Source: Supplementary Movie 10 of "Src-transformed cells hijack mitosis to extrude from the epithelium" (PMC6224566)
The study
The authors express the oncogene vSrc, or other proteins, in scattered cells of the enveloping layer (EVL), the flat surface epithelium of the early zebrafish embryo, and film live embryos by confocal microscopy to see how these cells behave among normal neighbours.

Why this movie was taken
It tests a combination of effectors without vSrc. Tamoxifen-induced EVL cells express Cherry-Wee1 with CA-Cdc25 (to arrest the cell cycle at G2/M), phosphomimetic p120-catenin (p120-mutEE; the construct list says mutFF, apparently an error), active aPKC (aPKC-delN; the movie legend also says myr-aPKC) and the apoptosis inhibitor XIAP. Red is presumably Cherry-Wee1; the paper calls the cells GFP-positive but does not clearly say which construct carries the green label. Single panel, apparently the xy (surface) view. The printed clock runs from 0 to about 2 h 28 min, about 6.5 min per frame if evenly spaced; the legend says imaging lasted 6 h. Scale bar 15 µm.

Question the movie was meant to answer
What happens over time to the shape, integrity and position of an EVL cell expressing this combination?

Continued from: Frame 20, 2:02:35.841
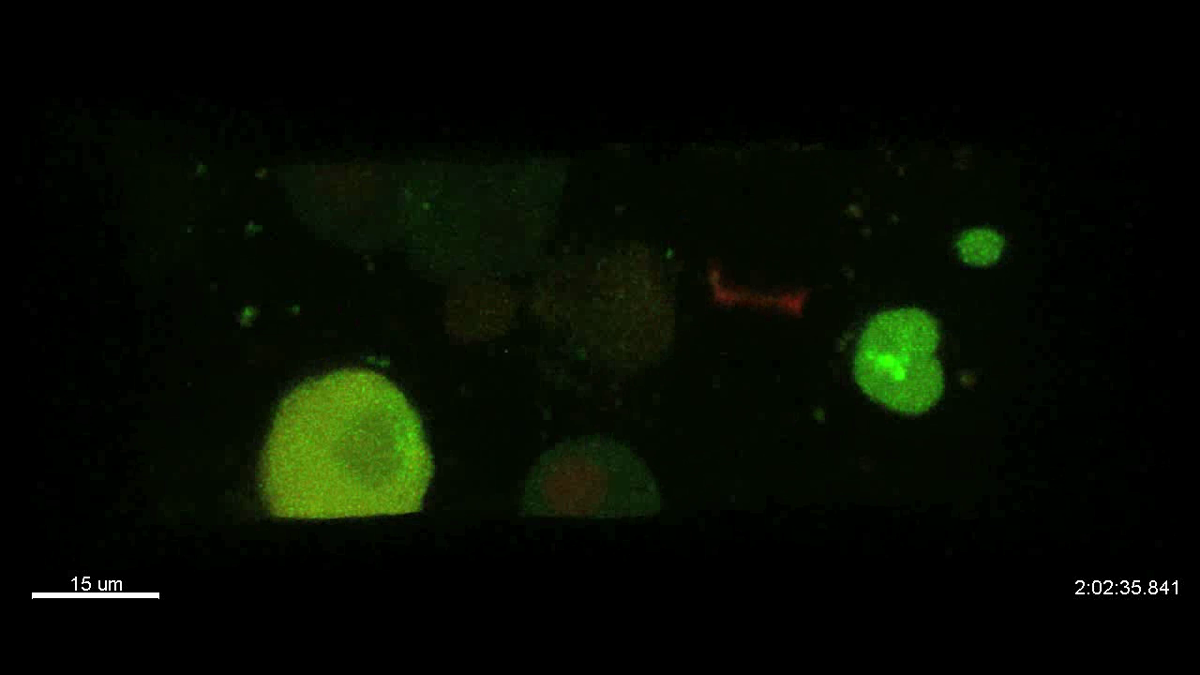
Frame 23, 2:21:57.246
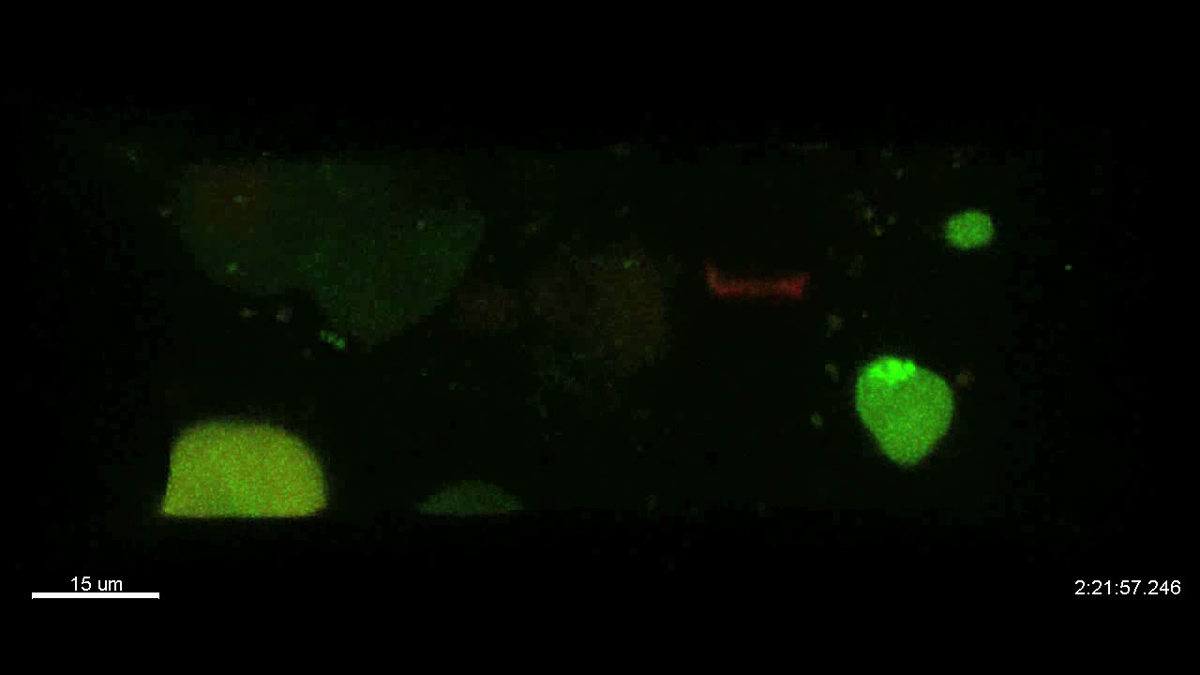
The two products of the broken cell now have different fates: the nuclear remnant stays put in the plane of the sheet as an almost empty ghost, while the cytoplasmic body stays intact beneath it and is carried away. The remnant keeps its ragged outline, and the small round body beside it fades, as expected if leakage is largely finished and little retained Cherry-Wee1 is left.

The cytoplasmic body drifts about 14 µm, and the faint deep cells shift by a similar amount in the same direction. The remnant and Cherry-positive strip barely move. The side view (Movie 11) places the body wholly below the EVL, at the depth of those cells, and sinking slightly farther. It is therefore probably carried with the deep cell layer, which slides relative to the EVL, rather than crawling. It keeps both labels and deforms, so its membrane still seems sealed. The dim region disappears, then faintly reappears on the opposite side, consistent with rolling, and the side view shows a small cavity where the field edge cuts the body, so the region may be an internal vacuole. Cropping by the field edge explains most of the body's apparent shrinkage.

The distant labelled body changes from two-lobed to tapered without dividing, and its bright cluster comes to lie at the margin, so it is still deforming or rotating.

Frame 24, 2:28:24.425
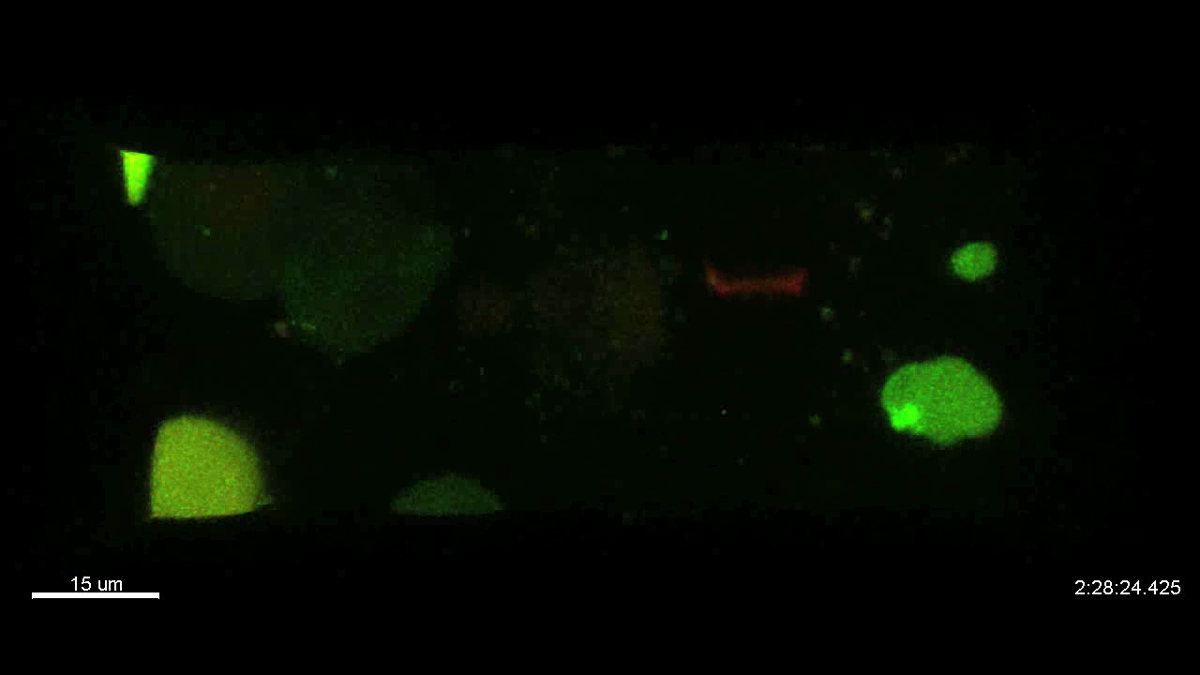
The broken cell's cytoplasmic body keeps a sealed membrane and retains both labels as it leaves the field below the EVL, while the nuclear remnant stays in the sheet as a dim, spread-out ghost. The body's free edge retreats about 7 µm, but the faint deep cells shift only about 3–4 µm the same way. Simple transport with those cells therefore explains less than I suggested; rolling, deformation or movement of its own may add to it. A fine point now trails from its margin near the field edge, perhaps a thin tether or small protrusion. The Cherry-positive strip stays put but bows slightly.

The distant labelled body changes from tapered to a broad, bumpy oval. Its bright cluster compacts and shifts along the margin, so its cortex still appears deformable. A labelled wedge of unknown origin enters elsewhere.

Over these 2.5 h, this cell lost its flat form and split without vSrc or visible mitosis, one part going basally and the other remaining at the surface until it emptied. This resembles the apicobasal splitting of a vSrc cell in the study's side view (Movie 2), though there the apical part stays intact. No matched control is in view, so the effector responsible remains unresolved.

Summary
The enveloping layer (EVL) is a thin epithelium whose cells normally stay flat through cadherin junctions, apical–basal polarity and cortical tension. Here one cell carries Wee1/Cdc25, p120-catenin, aPKC and XIAP constructs that alter cell cycle, adhesion, polarity and apoptosis. For about an hour it stayed spread, about 30 µm across, with a distinct, budded nucleus, while its margin alternated between angular and smooth, probably as contacts and tension shifted. Its area eased slightly and cytoplasmic Cherry rose. It tilted and narrowed at 1:11 and contracted into lobes at 1:17. By 1:24 it formed a nuclear compartment at the level of the sheet and a larger cytoplasmic lobe below it, joined at a waist. The two lay side by side at 1:43 and were clearly apart at 1:50. The nuclear body then lost both labels, probably by lysis, and was a flat ghost in the plane of the sheet by 2:02. The cytoplasmic body kept both labels and was leaving the field beneath the EVL by 2:28. No mitosis was visible.

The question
The movie, read with the side view of the same cell (Movie 11), answers this for this cell. Shape and integrity: it is flat and whole from 0:00 to 0:52, compartmentalised at 1:24, in two pieces by 1:50, and reduced to a nuclear remnant plus an intact cytoplasmic body at 2:02. Position: the cytoplasmic body left basally, to the depth of the deep cells, while the nuclear body stayed at the level of the EVL until it emptied. Whether that half was lifted off apically or remained in the sheet is unclear, because neighbours and junctions are unlabelled. The split resembles that of a vSrc cell (Movie 2), whose apical part stays intact. One cell without a matched control cannot show which component was responsible. In Movie 9, which has the cell-cycle arrest and p120-mutEE with an Anillin reporter but no added aPKC or XIAP, one of two bright cells also contracts and breaks up while the other stays whole, so part of the effect may not need active aPKC. The stated 6 h extend beyond this clip.

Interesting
First, a nuclear bud was present from the start and disappeared at about 1:11 to 1:17, before breakup. It could have merged or been turned out of view as the cell tilted, and it could mark earlier faulty division or a weak envelope that later failed. I am confident of the bud, not of the link. Lamin and histone reporters could test whether budded cells break more often.

Second, the part without a visible nucleus outlasted the nuclear part. Its membrane may have resealed during splitting while the nuclear body's ruptured. Both labels fell together in the nuclear body, roughly halving within one frame interval, while the cytoplasmic body stayed constant, which fits general permeability and not bleaching. Lysis is still only probable. A membrane reporter, a membrane-impermeant dye and a caspase sensor, imaged in three dimensions, would test this.

Third, Cherry rose in the cytoplasm in two phases: slowly, to about one and a half times its starting level by 0:52 while the nucleus looked intact, then in a step at 1:24 as nuclear Cherry fell. The slow phase could be synthesis, Cherry maturation or weaker nuclear retention; the step fits envelope leakage during the squeeze, with partial escape from G2/M an alternative. Nuclear Cherry saturates the display until 1:17, so its early loss cannot be judged. An inert nuclear reporter, lamin and a Cdk1 sensor would separate these.

